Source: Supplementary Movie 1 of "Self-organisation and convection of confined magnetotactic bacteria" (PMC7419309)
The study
The authors confine a concentrated suspension of Magnetospirillum magneticum AMB-1 in sealed square glass capillaries (80 to 500 µm wide), apply a uniform magnetic field perpendicular to a capillary wall with two coils, and film how the population behaves. The field acts as a torque that aligns the swimming cells. Cells were selected for motility and for one preferred swimming direction along the field; some non-motile and dead cells remain.

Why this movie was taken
It appears to be one of the experimental recordings of the suspension. It is a single greyscale microscope view with no fluorescent marker described. Experiments were recorded at 10 frames per second, mostly at 2 mT; the playback speed, capillary size and moment of field switching for this file are not stated. Many stored frames are repeats (about 480 distinct of 3360). Scale bar 50 µm.

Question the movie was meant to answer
How are the bacteria distributed in the capillary, and how do they and the surrounding fluid move over time?

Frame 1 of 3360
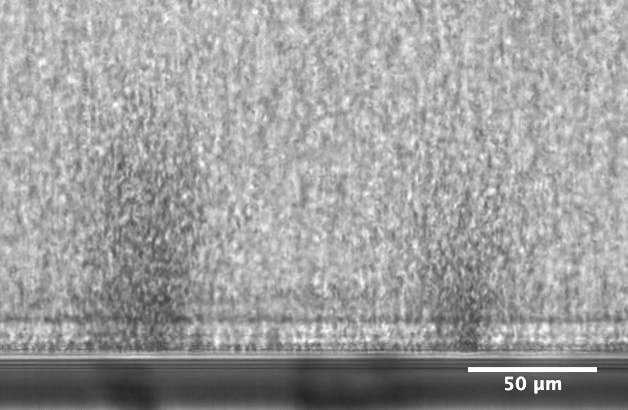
The suspension is a crowd of *Magnetospirillum magneticum* AMB-1, spiral cells a few micrometres long. In this species a chain of magnetite-bearing magnetosomes makes each cell a compass needle, and a flagellum at each pole drives it. The field only turns the cells; it does not pull them. Because this population was selected for one swimming direction, aligned cells should swim together toward one wall, where the glass stops them but their flagella keep pumping fluid. The experiment asks whether that crowd stays an even layer or, through the flows the cells share, breaks up and stirs the fluid.

The population is already unevenly distributed. Two darker, finely grained columns rise from the wall about 120 µm apart, the larger reaching roughly 70 to 80 µm into the capillary, with paler suspension between them. In this unlabelled view, the darkening probably means more cells scattering light, so I read the columns as bacterial plumes. Much of the grain runs perpendicular to the wall, which fits cells aligned by a field that is already on, though its timing is not stated. One still cannot show flow; if these are convective plumes, cells should move outward within them and return to the wall between them.

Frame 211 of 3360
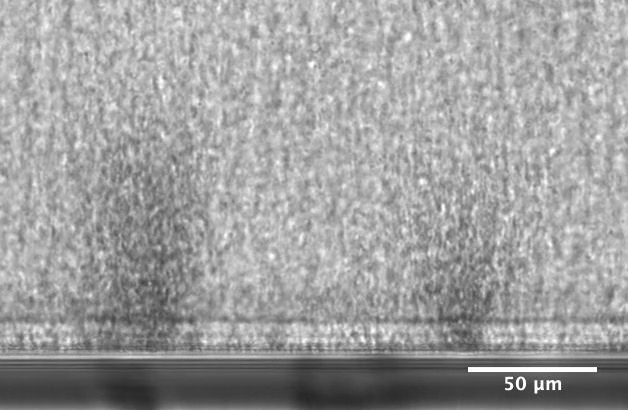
The bacteria keep both plumes the same size while streaming through them, outward inside each plume and back toward the wall between. Following how the grain shifts, the pattern in the larger plume's middle moves away from the wall at about 3 µm/s and that in the smaller at about 2 µm/s, while the pale suspension between them moves toward the wall at about 2 µm/s, if recorded images are 0.1 s apart (about 3.5 s for this interval). Close to the glass, cells drift sideways toward both feet at 1 to 2 µm/s.

That sideways drift runs across the field, and the outward stream runs against the direction this population was selected to swim, so neither is simple magnetic swimming. Moving fluid is the likeliest carrier, and the stable outline with changing contents fits a steady circulation.

These speeds are far below free AMB-1 swimming, about 44 µm/s in dilute culture medium (PMC11293504). The grain may be dominated by slow, non-motile or overlapping out-of-focus cells, or the true time step may be shorter than assumed, so I trust the directions more than the speeds.

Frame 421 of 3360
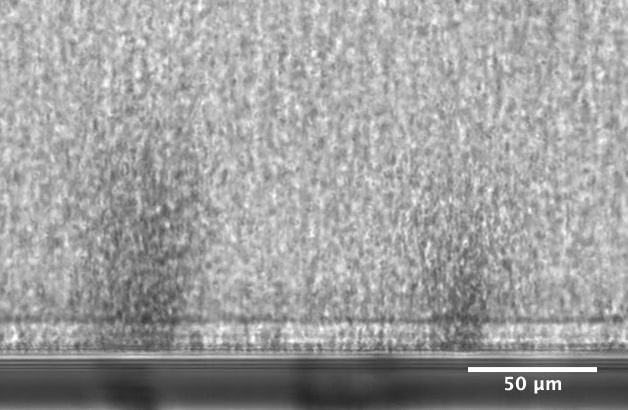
The plumes persist without net growth or merging because the same circulation keeps running: cells move outward in both plumes at roughly 1.5 to 2.5 µm/s, toward the wall between them at about 2 µm/s, and sideways along the glass into both feet (0.1 s between recorded images assumed). The larger plume's column stays equally dense throughout, so supply and loss are closely matched.

The smaller plume is informative in shape: its cells are packed into a narrow foot at the wall, about 17 µm wide, and become sparser as the column broadens away from it. With inflow at the foot and outflow above, this fits wall-gathered cells being swept into the foot, carried outward by fluid while probably still facing the wall, and escaping at the edges where the flow weakens. Simple attraction to the wall, or to a preferred oxygen level, would give an even layer rather than two columns fed from the sides, so shared flow is the better organiser.

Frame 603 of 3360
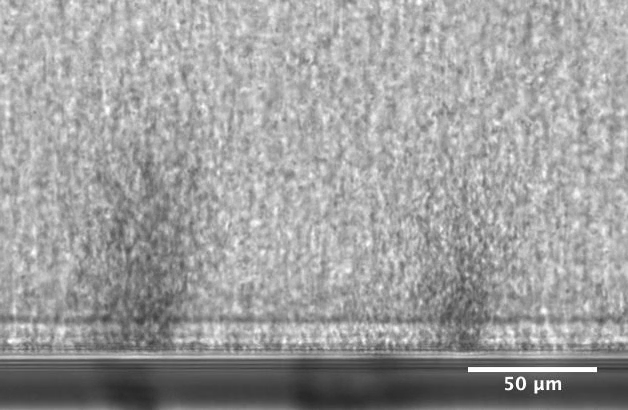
The larger plume's foot loses some cells from its flanks near the wall while the column above stays as dense as before. The foot's full spread shrinks from about 45 to 35 µm, and its darkness falls by roughly a tenth by the end; its densest part stays about 32 µm wide, so this is a trimming of the flanks rather than a collapse. The smaller plume keeps its narrow foot, and the spacing of about 126 µm is unchanged.

Cells still drift along the glass toward both sides of the larger foot at about 2 µm/s, the plume's grain still moves outward, and the suspension between the plumes still moves toward the wall. Stronger inflow squeezing the foot would have darkened it, and it does not darken; more likely, outflow briefly carries away slightly more cells than arrive. Cells shifting along the line of sight could look the same. At about 3 s, if recorded images are 0.1 s apart, this may still be a fluctuation.

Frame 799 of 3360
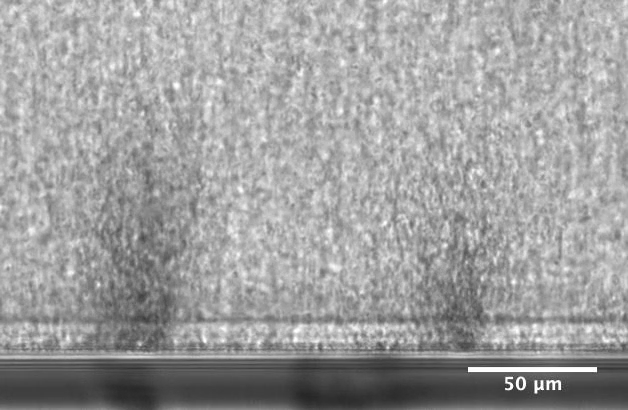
The bacteria still hold two plumes at an unchanged spacing of about 125 µm. The larger plume did not keep losing cells: its foot regains most of its darkness at a width of about 32 µm, so the loss I described earlier was a fluctuation. By the end two denser strands, about 10 µm apart, can be told apart inside that foot, the first hint that it may not be a single stream.

The wall between the plumes explains how the feet are fed. Cells there move toward the glass at about 2 µm/s, yet they do not pile up, because next to the wall they drift sideways into the feet, at about 2 µm/s on both sides of the larger foot. In the plumes the grain moves outward at a similar speed. Wall-held cells pushing fluid together would sustain such a loop and so gather still more cells; the loop is visible in the moving grain, while the pushing that drives it is inferred. Optical fringes at the glass could still hide a layer one or two cells thick.

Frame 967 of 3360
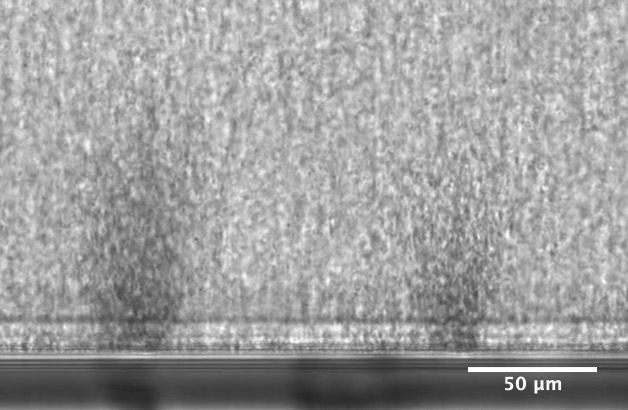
The two plumes keep circulating, and the smaller one gains cells at its foot. A second, thinner strand gathers about 10 µm from the original narrow foot, on the side facing the larger plume, and the foot's overall darkness rises by roughly a tenth. The cell-rich column above also ends slightly wider.

The larger plume does not swell in step, which argues against a change in the field or in everyone's swimming, since either should affect both. More likely, inflow along the wall is delivering more cells to that side of the smaller foot: the drift of cells along the glass from between the plumes is about 1.5 µm/s here, slightly faster than earlier, if recorded images are 0.1 s apart. Inside both plumes the grain continues to move outward at 2 to 2.5 µm/s, and between them it moves toward the wall. Grain in the bulk still runs mostly perpendicular to the wall, consistent with cells staying magnetically aligned.

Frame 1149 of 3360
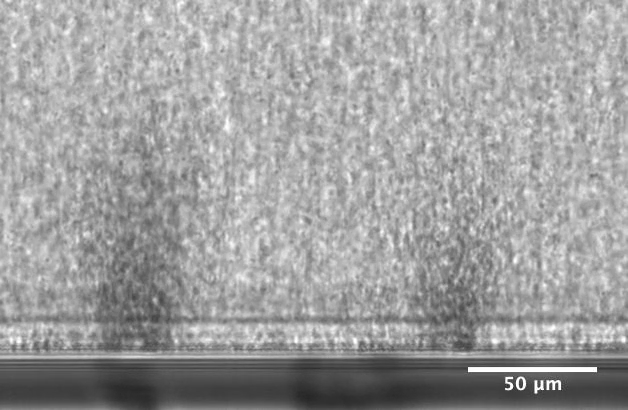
The bacteria keep both plumes circulating, and the larger plume's foot becomes two strands. They stand about 12 µm apart at the glass with a slightly paler line between, so this plume is probably fed by two neighbouring streams. The smaller plume keeps the second strand it gained at its foot, so that gain was more than a passing flicker.

The larger plume is densest in its lowest 30 µm or so and fades outward, and its upper half ends several per cent paler. It has no dense cap at its tip. If outward fluid carried cells up to a height where their wallward swimming just balanced it, and none escaped, they should collect there. Instead, the moving grain spreads sideways above the plumes and heads back to the wall between them, so cells probably leave the column's flanks and tip and return to the glass, where the inflow along the wall brings them to the feet again.

Direct magnetic attraction is a poor alternative for gathering cells sideways: aligned magnets lying side by side repel, and such forces are probably weak between cells this far apart.

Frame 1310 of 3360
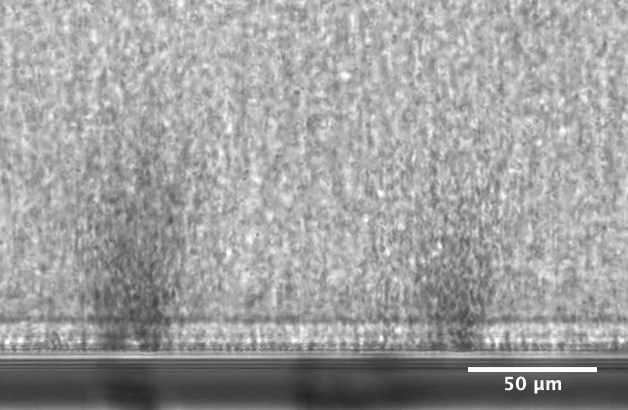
The bacteria keep both plumes circulating, with the grain moving outward at about 2.5 µm/s in each and toward the wall between them at about 2 µm/s, if recorded images are 0.1 s apart. The larger plume's upper half does not regain the few per cent it lost; it pales slightly further while its two-stranded base stays densest.

The grain of the smaller plume hints at what this flow does to the cells. Rather than all standing perpendicular to the wall, streaks on its flanks splay slightly, leaning away from the plume's centre with distance from the glass. Fluid rising through the plume and returning outside it shears the flanks, which should turn wall-facing cells a little inward and give this fan, while the magnetic torque limits the tilt. Those cells would then swim partly toward the centre, opposing leakage from the flanks.

The average lean is only about 2 to 5 degrees, hardly more than the variation from moment to moment, so it agrees with the flow but is weak evidence for the tilting itself.

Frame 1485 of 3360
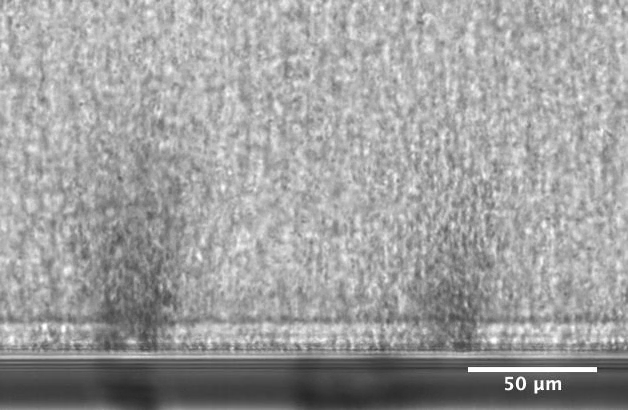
The bacteria keep both plumes circulating in the same sense, outward inside and toward the wall between, and neither changes clearly in size. The larger plume's upper half holds steady at its slightly reduced density. Over about 3 s, if recorded images are 0.1 s apart, this is turnover within a nearly steady pattern.

The plumes' texture hints at their depth. Cells in the smaller plume make crisp, short streaks, but much of the larger plume's upper half, and the side of its foot away from its neighbour, is a smoother haze. Those cells probably lie partly outside the focal plane, so the larger plume may broaden or lean along the line of sight as it leaves the wall, and its two strands at the foot may stand at different depths. That weakens my earlier reading of the outward fading as leakage from the flanks, because spreading in depth could contribute. Lower cell density or more varied cell orientation could also soften the grain.

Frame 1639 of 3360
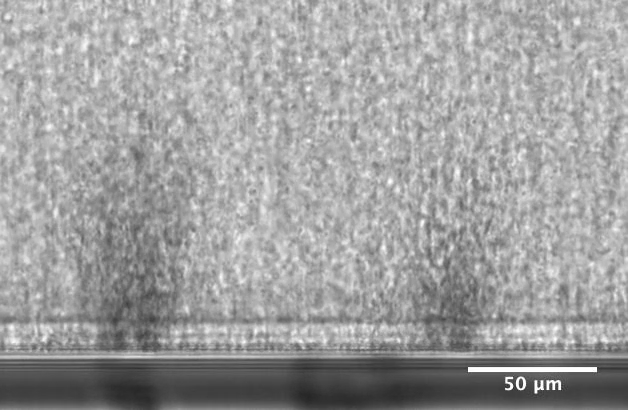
The bacteria keep both plumes running, while the larger one loosens near its base. Its lower column widens from about 30 to 36 µm and, after darkening slightly, ends a little paler, while its foot at the glass gains about a tenth in darkness. That fits cells spreading sideways just above a foot that is still being fed.

Above this the larger plume is slowly weakening: its upper half is about a tenth paler than in the first seconds. The pattern has lasted at least 27 s if recorded images are 0.1 s apart, while AMB-1 swimming freely at about 44 µm/s (PMC11293504) would cross a plume in a few seconds. It therefore outlives any one cell's passage and needs continuous power from the flagellar motors, which run on the cells' ion gradient. A dense crowd in a sealed capillary should use up oxygen, so some loss of swimming could explain the paling; yet the grain still moves outward at about 2 µm/s, and the smaller plume has paled only slightly, so a local change in supply is equally possible.

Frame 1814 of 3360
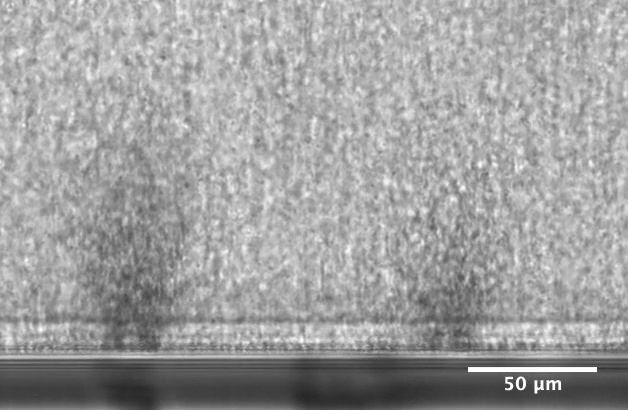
The bacteria keep both plumes circulating, at the same spacing. The larger plume's lower column ends somewhat narrower again, so the loosening I described last time was a passing fluctuation, though its upper half stays paler than at the start. Both feet have crept a few micrometres along the wall in the same direction since the movie began, the smaller toward the larger and the larger away from it, so the spacing is kept while the whole pattern slides.

One bright speck offers a probe of slow places. It appears midway, about 87 µm from the wall beside the larger plume's outer end, then stays within about 2 µm for over a second while the surrounding grain rearranges, dimming by the end. A free swimmer should travel tens of micrometres in that time. The grain streams outward inside the plume and toward the wall outside it, so a non-motile cell or debris near the border between them could stay almost still, as could a cell swimming wallward against an equal outward flow. Attachment to the front or back glass would also explain it, although its appearance and dimming suggest it may be moving through focus.

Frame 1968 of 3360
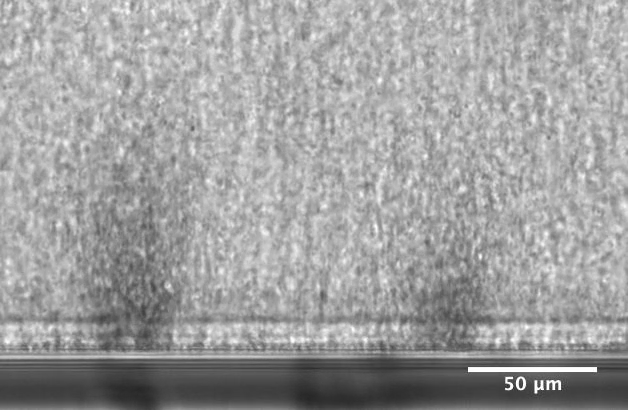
The bacteria keep both plumes circulating, while the smaller one becomes more confined to the wall. Its foot ends a little darker and now spreads about 23 µm along the glass, but the speckled column above, which earlier reached well beyond 50 µm, grows sparser. Supply to the foot has therefore not failed: cells still drift along the glass into it, and the grain above still moves outward at a little over 2 µm/s if recorded images are 0.1 s apart. Fewer cells are probably being carried far out, or those above are spreading sideways or out of focus.

The larger plume ends with a faint V at its base: streaks on both flanks lean away from the centre with distance from the glass. It is clear only at the very end and does not show in the average grain direction over the interval, so it may be an outline of crowded cells rather than cells tilted by shear at the flanks. The outward flow itself does not rest on it, because the grain in this plume visibly moves away from the wall.

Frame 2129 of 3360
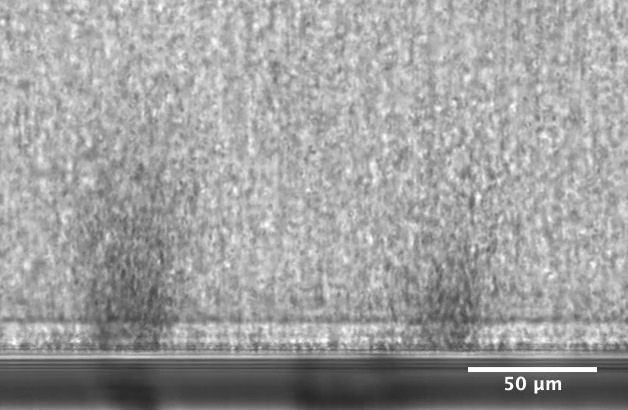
The bacteria keep both plumes circulating, but the larger plume's V-shaped base does not last. Soon its cells fill a straighter-sided foot, about 30 µm wide at the end, whose outer strand shifts about 4 µm farther from the neighbour, so its two strands now stand about 15 µm apart. The smaller plume regains some density in its lowest 35 µm, but its column higher up keeps thinning, so its confinement to the wall continues.

The V's brief life weakens my use of it as evidence for shear-tilted cells. From typical AMB-1 magnetic moments, a field near 2 mT probably realigns a cell within about a tenth of a second, so the gentle shear around these plumes should tilt it by only a few degrees. The V leaned more steeply, so it was more likely a passing outline of crowded cells than their swimming direction. The grain in the foot now runs mostly perpendicular to the wall, consistent with strong magnetic alignment, while it moves outward in both plumes at 2 to 2.5 µm/s and toward the wall between them, if recorded images are 0.1 s apart.

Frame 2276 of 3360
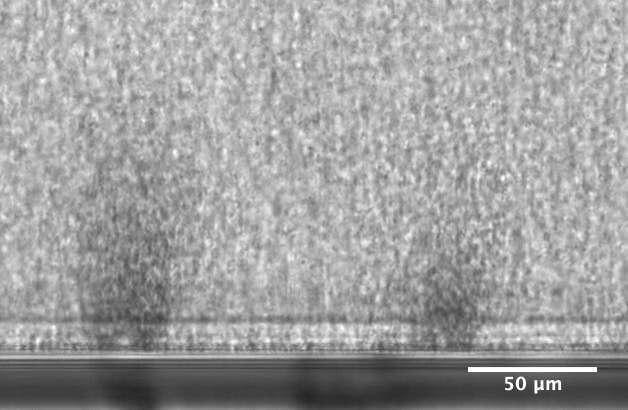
The bacteria keep both plumes circulating, and the larger plume's foot remains divided. Its crisp core, about 15 µm wide, stands on the side facing its neighbour, with a smoother shoulder and the second strand on the other side, while the smaller plume's cells form a compact knot near the wall. The columns above both continue to lose density slowly.

The feet matter because they are probably the engine. A free swimmer's thrust is balanced by its own drag, so it pushes no net force into the fluid. A cell stalled against glass is held by the wall while its flagella drive fluid outward, and many side by side should act as a pump that draws more cells in along the wall. The motion of the grain matches this: it moves outward above both feet at 2 to 2.5 µm/s and along the glass toward them at 1 to 2 µm/s, if recorded images are 0.1 s apart. A lopsided foot should tilt the outflow, yet the larger plume does not lean consistently, perhaps because its other strand lies at a different depth. The flagellar pumping is inferred; the circulation it would drive is seen.

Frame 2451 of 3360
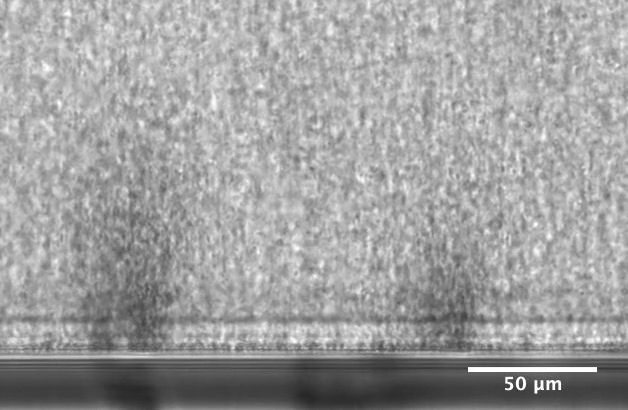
The bacteria keep both plumes circulating, and the larger plume's lopsided foot is now clearly lasting. Crisp streaks fill the side facing its neighbour, while a smoother, hazy shoulder lies on the other side near the wall throughout, about 3 s if recorded images are 0.1 s apart. Both sides end in their own strand at the glass, about 13 to 15 µm apart.

The haze suggests that the shoulder's cells lie outside the focal plane. The larger plume may therefore be two neighbouring feet, or one foot extended in depth, seen superimposed across the capillary. This could partly explain why it looks bigger than the smaller plume, without needing stronger pumping.

The smaller plume's foot darkens slightly while its column above thins further, so its cells are becoming concentrated near the wall even though the grain there still moves outward at about 2 µm/s. Between the plumes the grain continues toward the wall.

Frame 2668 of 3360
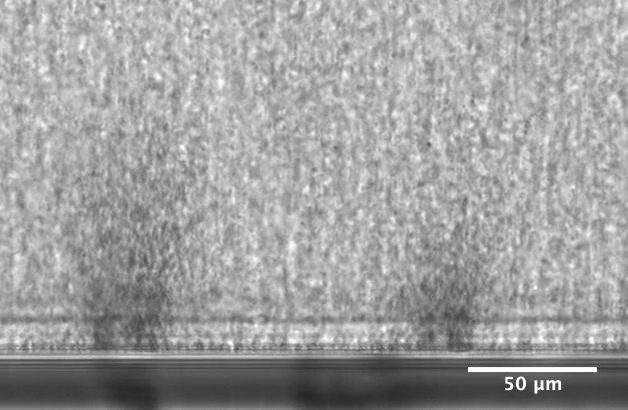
The bacteria keep both plumes circulating, but the larger one is running down slowly. Its column keeps paling, its upper half now roughly a quarter fainter than in the first seconds, and its grain moves outward at about 1.5 µm/s, slower than the earlier 2 to 3 µm/s if recorded images are 0.1 s apart. Inflow along the glass toward its foot has also slowed, to about 1.5 µm/s. The foot stays dark: weaker outflow that carries cells less far would leave more of them near the wall. The smaller plume's outflow has not slowed, so a general loss of swimming is not the simplest cause.

The larger foot's hazy side ends as a second dark leg about 15 µm from the crisp one. This strand has been moving away from its partner, so it is more likely swimmers at another depth than a mark on the glass.

A bright speck again lingers beside this plume, about 90 µm from the wall, staying nearly still for over a second before fading. A free swimmer should have left. The border between outward and returning streams is slow, and a non-motile cell could pause there while drifting through focus; a cell briefly stuck to the glass would also fit.

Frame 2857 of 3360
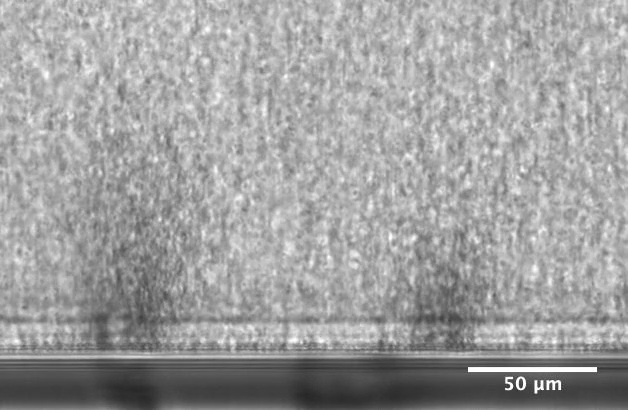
The larger plume's two strands stay distinct as cells thin out between them. By the end, crisp streaks perpendicular to the wall fill mainly the side facing its neighbour, and a paler patch separates them from the second dark leg, about 16 µm away at the glass.

That leg hardly moves as the cells beside it clear, which a mark on the glass or a few stuck cells would also do. Against this, the strand formed during the movie and had already shifted several micrometres along the wall, so it is more likely a second stream of swimmers, probably at another depth.

The larger plume's outward motion is at its weakest so far, about 1 µm/s if recorded images are 0.1 s apart, while the smaller plume's remains above 2 µm/s. Around both, the grain still moves toward the wall between the plumes and along the glass into the feet. Since the two plumes do not slow together, local supply or a shift in depth explains this better than a change in field or motility. The smaller plume tightens into a compact knot and its column stays thin.

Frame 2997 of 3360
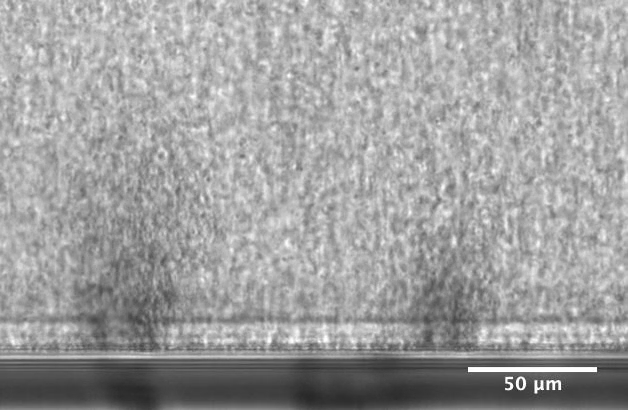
The bacteria refill the hazy side of the larger plume's foot, so the clearing I described last time was a fluctuation. Its lower column widens to nearly 40 µm, with crisp streaks still filling mainly the side facing its neighbour, while the column farther out stays pale. The return of smooth haze fits cells moving back into an out-of-focus part of the plume. Outward motion in this plume recovers to about 2 µm/s if recorded images are 0.1 s apart, and the loop of return between the plumes and inflow along the glass continues.

The narrow second leg shows no clear movement here. A static dark patch in the glass band lies beneath this foot; could such marks create or pin the plumes? Probably not: a similar patch farther along has no plume above it, the smaller plume has no obvious patch beneath it, and both feet have crept several micrometres relative to these marks. The feet's positions are therefore more likely set by the cells' collective flow.

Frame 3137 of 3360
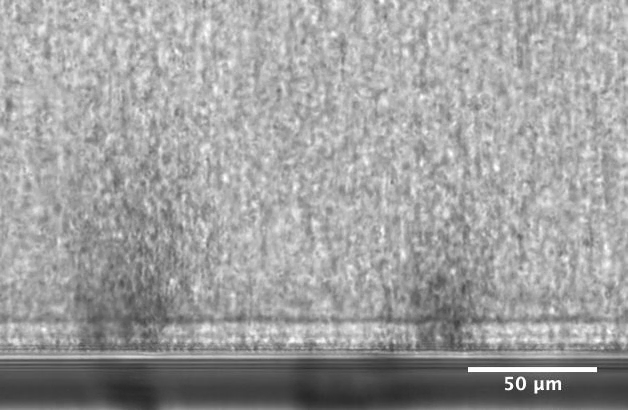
The bacteria fill the out-of-focus side of the larger plume's foot until its two halves nearly join. By the end, haze and crisp streaks form an almost continuous base about 32 to 35 µm wide. The second leg changes with it, broadening, briefly standing out again, then blending into the haze. Its changing width and contrast further favour swimmers at another depth, although haze could be covering a faint mark.

The plume therefore probably stands on a foot extended in depth, or on two feet that exchange cells. Wall-held cells pumping fluid should draw swimmers along the glass in both directions, including the one this side view compresses. In the plane that can be seen, cells do drift along the glass toward both feet at about 1 to 2 µm/s, and the grain moves outward in both plumes and toward the wall between them, if recorded images are 0.1 s apart.

The smaller plume's foot briefly shows a pale gap at the wall, the space between its own two strands, which mostly refills.

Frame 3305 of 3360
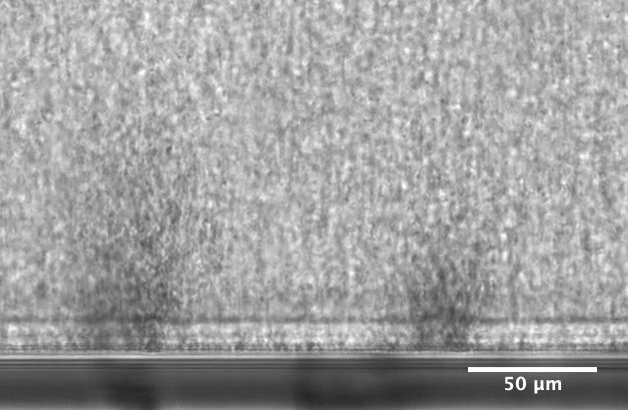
The out-of-focus side of the larger plume loses some haze toward the end, leaving crisp streaks as the densest part of its base. The narrow second leg fades with the haze: a mark on the glass should have stood out more as cells cleared, so this strengthens the case for swimmers at another depth. The smaller plume's foot ends somewhat darker and fuller, about 22 µm wide at the glass, beneath a column that has thinned to about half its early density.

The pattern has now lasted at least 55 s if recorded images are 0.1 s apart, without merging, but it is not strictly steady. Both columns have retracted toward the wall while their feet stayed dense, and both feet have slid several micrometres in the same direction with their spacing kept. The cells turn over continually: outward in the plumes, sideways above them, back toward the wall between and along the glass into the feet. That loop is powered, most likely, by wall-held cells driving fluid outward; the paling columns suggest that it now carries cells less far.

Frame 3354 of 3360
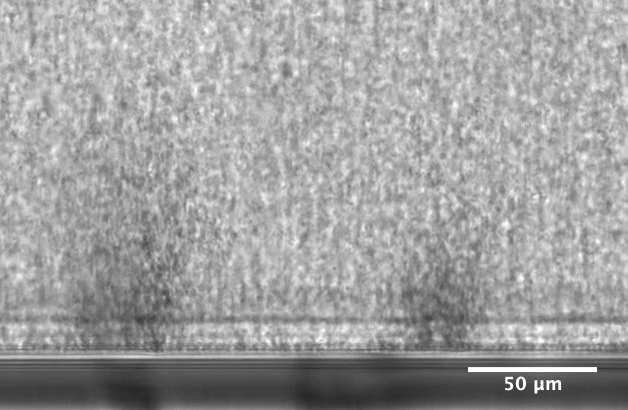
The bacteria keep both plumes running in this last moment, about 0.8 s if recorded images are 0.1 s apart, so the changes are turnover: the larger plume's hazy side stays filled beside its crisp streaks, and a small pale gap shows at the wall between the two strands of the smaller plume's foot.

The close timing shows how slowly cells travel here. A few patches of grain in the larger plume's outer half last through neighbouring moments while shifting by no more than about 1 µm, whereas a cell swimming freely at tens of micrometres per second should cover several. The grain in both plumes still shows a net shift away from the wall. Wall-facing cells may therefore be slightly outpaced by outward fluid, so that swimming and flow nearly cancel, as the plume model requires. Slow or stuck cells, or overlapping out-of-focus cells, could look similar, and the patches cannot be resolved into individuals. The movie thus ends with a continually renewed pattern whose circulation shows in the motion of the crowd, though not in the path of any single cell.

